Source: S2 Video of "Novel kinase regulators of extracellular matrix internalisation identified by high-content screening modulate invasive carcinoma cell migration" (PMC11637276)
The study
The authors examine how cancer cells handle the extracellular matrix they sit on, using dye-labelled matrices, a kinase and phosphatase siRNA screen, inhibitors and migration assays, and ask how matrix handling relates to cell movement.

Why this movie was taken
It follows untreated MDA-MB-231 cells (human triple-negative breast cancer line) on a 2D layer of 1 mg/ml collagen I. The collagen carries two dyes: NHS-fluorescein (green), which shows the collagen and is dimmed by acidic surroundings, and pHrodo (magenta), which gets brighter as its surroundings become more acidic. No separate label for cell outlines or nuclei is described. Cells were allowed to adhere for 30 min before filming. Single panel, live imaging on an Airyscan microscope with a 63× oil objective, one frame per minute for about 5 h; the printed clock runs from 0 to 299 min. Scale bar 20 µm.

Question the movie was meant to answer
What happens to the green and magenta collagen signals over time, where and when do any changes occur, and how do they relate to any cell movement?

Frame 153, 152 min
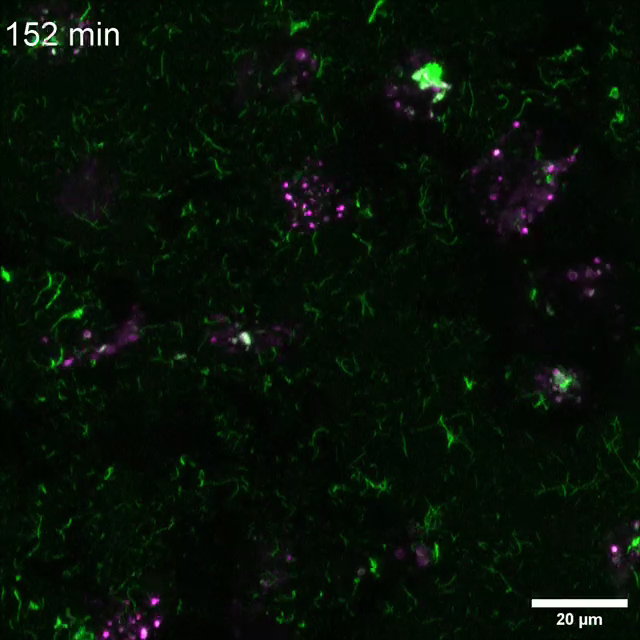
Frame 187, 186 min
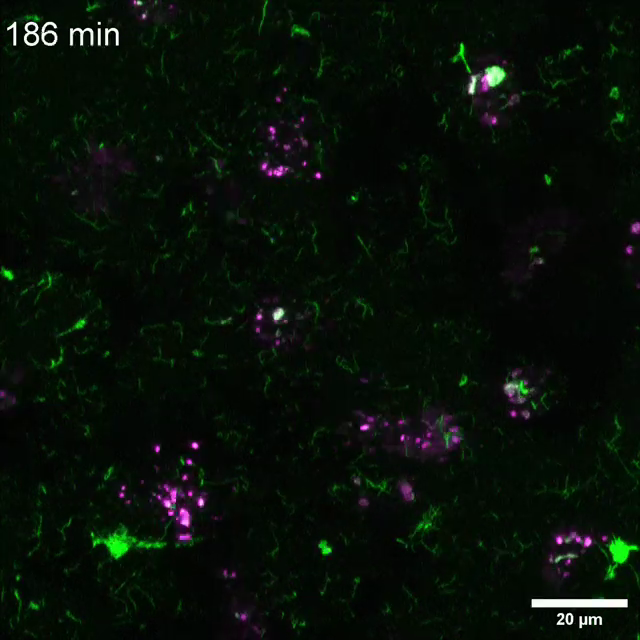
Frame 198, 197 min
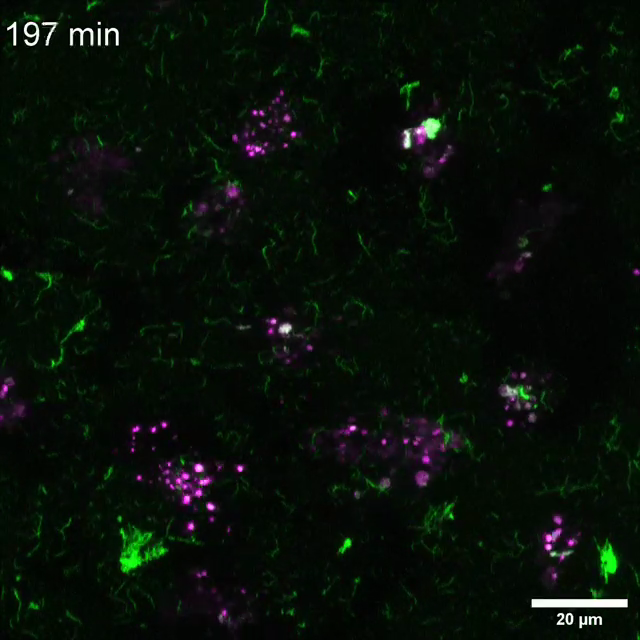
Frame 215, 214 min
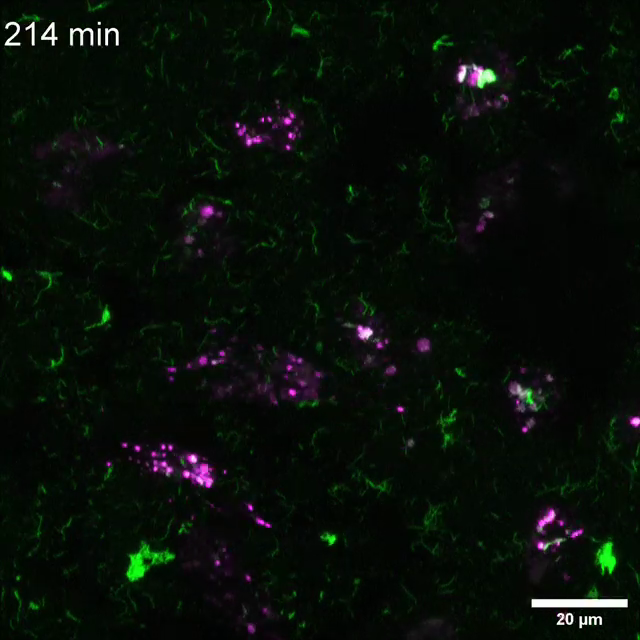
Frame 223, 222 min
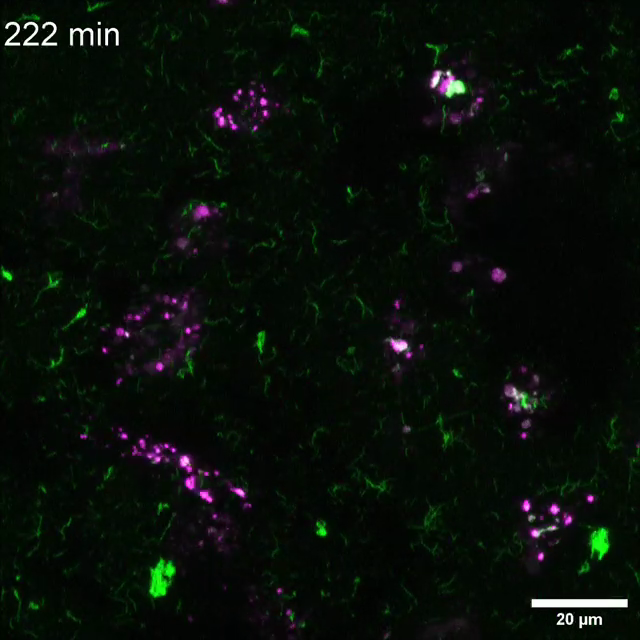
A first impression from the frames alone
Large collagen bodies stay bright in both dyes for hours, while small vesicles become pHrodo-dominant. Seen: the compact body of the mixed-spot cell stays strongly positive for both dyes from about 145 min to the end, and the neighbour's clump keeps fluorescein after its pHrodo jump. Many small spots show mainly pHrodo. Known: fluorescein dims in acid. Inference: big bodies may stall at mildly acidic pH, have a neutral core, or regain fluorescein by proteolytic dequenching. This would be size-dependent maturation, but bright packing or saturation could mimic it.

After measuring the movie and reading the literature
Swallowed collagen clumps keep their acid-dimmed green dye
In one movie, three of three swallowed collagen clumps that were followed kept their green dye for one to nearly three hours while the acid-sensing dye came on, unlike most small collagen spots; clump size alone does not explain it and no pH was calibrated.

Cells crawling on two-colour collagen gather fibrils into clumps and take them in. The green dye should dim in acid and the magenta dye brighten. The first reader saw large bodies stay bright in both while small vesicles became mainly magenta, and proposed size-dependent maturation.

The first half holds in 3 of 3 named bodies, all in one field. The lower-left clump is cleanest, being almost unclipped in magenta. Its magenta-to-green ratio was 0.07 before uptake, reached about 0.75 in half an hour, then crept to 0.87; green fell about 40% and then held. At equal magenta brightness it carries about 3.5 times the green of small spots. The mixed-spot body kept or regained green for nearly three hours. The upper-right load has green-rich and magenta-rich lobes side by side. One clump left outside never turned magenta.

Two tests went against the proposal. First, small vesicles were not seen to become magenta: of 20 followed for at least 20 minutes, 10 began green-rich and none of those turned magenta-dominant. These are selected slow, bright spots. The population shift towards magenta is no larger than the general loss of green. Second, size alone fails. The mixed body at 2.25 µm was strongly two-coloured, while all 19 other compact tracks of 2.2-3 µm were magenta-dominant, though some are repeats of one body. Compact bodies above 3 µm came from only four sites.

'Stalled' is also too strong: the mixed body jumped again at frames 193-213 and the upper-right green-rich area kept shrinking. Its green recovery came with growth in area, so added collagen or focus is simpler than dequenching.

The cause is untested. No calibration, pH-independent dye, membrane marker or inhibitor is present, and both dyes have pKa near 6.5. My best reading, about 40%, is slow and uneven acidification of dense fibril clumps. A different dye ratio in small cargo is a serious rival.

No replicate exists. S1 is a crop of the same clump and S3 has one dye. The paper reports rising pHrodo, slightly falling fluorescein and acidification in about 12 minutes; its figures show the clumps. I found no mention of the later plateau. Incomplete, uneven acidification of large irregular cargo is known for silica hexapods, and acid pockets for LDL aggregates. What remains new is a small, uncalibrated case with collagen in cancer cells.

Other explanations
1. Dye loading or cargo difference (about 25%). Clumps are surface fibrils labelled after gelation; small spots may carry soluble or fragmented collagen with another dye ratio. For: the ratio differs threefold at matched size, and individual small spots do not change ratio over 20-52 min. Against: nothing here; no neutral-pH ratio for small cargo.

2. Age, bleaching and cumulative degradation of small spots (about 20%). For: population G/R falls about as much as the green background; fluorescein bleaches easily. Against: the mixed body is about 170 min old and gained green; followed spots did not drift down.

3. Surface-connected or overlying fibrils (about 10%). For: green strands touch the upper-right load and, late, the mixed body; no membrane marker. Against: the lower-left clump moves with its cell and its channels correlate at 0.88-0.95.

4. Proteolytic dequenching or re-neutralisation (under 5%). For: mixed-body green rose 44% from frame 193 to 299. Against: area also grew from 116 to 187 px and unclipped R/G did not fall steadily; added material or focus is simpler.

5. Saturation or bright packing alone (under 5%). For: mixed body clipped after frame 203. Against: the clump is 0-2% red-clipped and passes the matched-brightness test.

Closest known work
NEAREST OPENED: PMC9680789 (passages). Large hexapod silica particles in dendritic cells and macrophages stay near neutral overall with acid cores, whereas cubes acidify. Same: large irregular cargo acidifies incompletely and unevenly. Differs: silica, phagocytes, calibrated with a pH-independent dye, linked to membrane rupture. Left as new: the same kind of picture, uncalibrated, in 3 collagen clumps in carcinoma cells.

PMC4813320 (opened, passages): macrophages make surface-connected, locally acid pockets on aggregated LDL. Differs in cargo, cell and shown surface connection.

PMC2699028 (opened, passages): 2 µm beads in epithelial cells acidify in 3-4 min and fuse with lysosomes at 74-120 min. No cargo size comparison seen; it cites work on phagosome size that I did not open.

PMC11637276 (opened; source): shows the first 11 min of one clump only.

PMC12570321 (opened, passages): dye pKa limits and fluorescein bleaching.

PMC10791009 (title and abstract opening only): matrix uptake and lysosomal degradation feeding breast cancer cells.

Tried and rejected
Size-dependent maturation: rejected as stated. Matched-size tracks differ threefold in ratio, compact >3 µm bodies come from 4 sites only, and overall Spearman was 0.09-0.14. Small vesicles becoming pHrodo-dominant one by one: 0 of 10 green-rich tracked spots did; the test is limited to slow, bright spots. Permanent stall: rejected for the mixed body and upper-right load. S1 as a replicate: rejected, a crop of S2. Dequenching: not accepted, area grew too. Technical: backward tracking lost two bodies and was replaced; an upper-right ratio step at 255-260 is a mask merge; a check returned nothing and was rerun. Searches found no report of size-dependent two-dye collagen maturation, but cover titles and abstracts only.

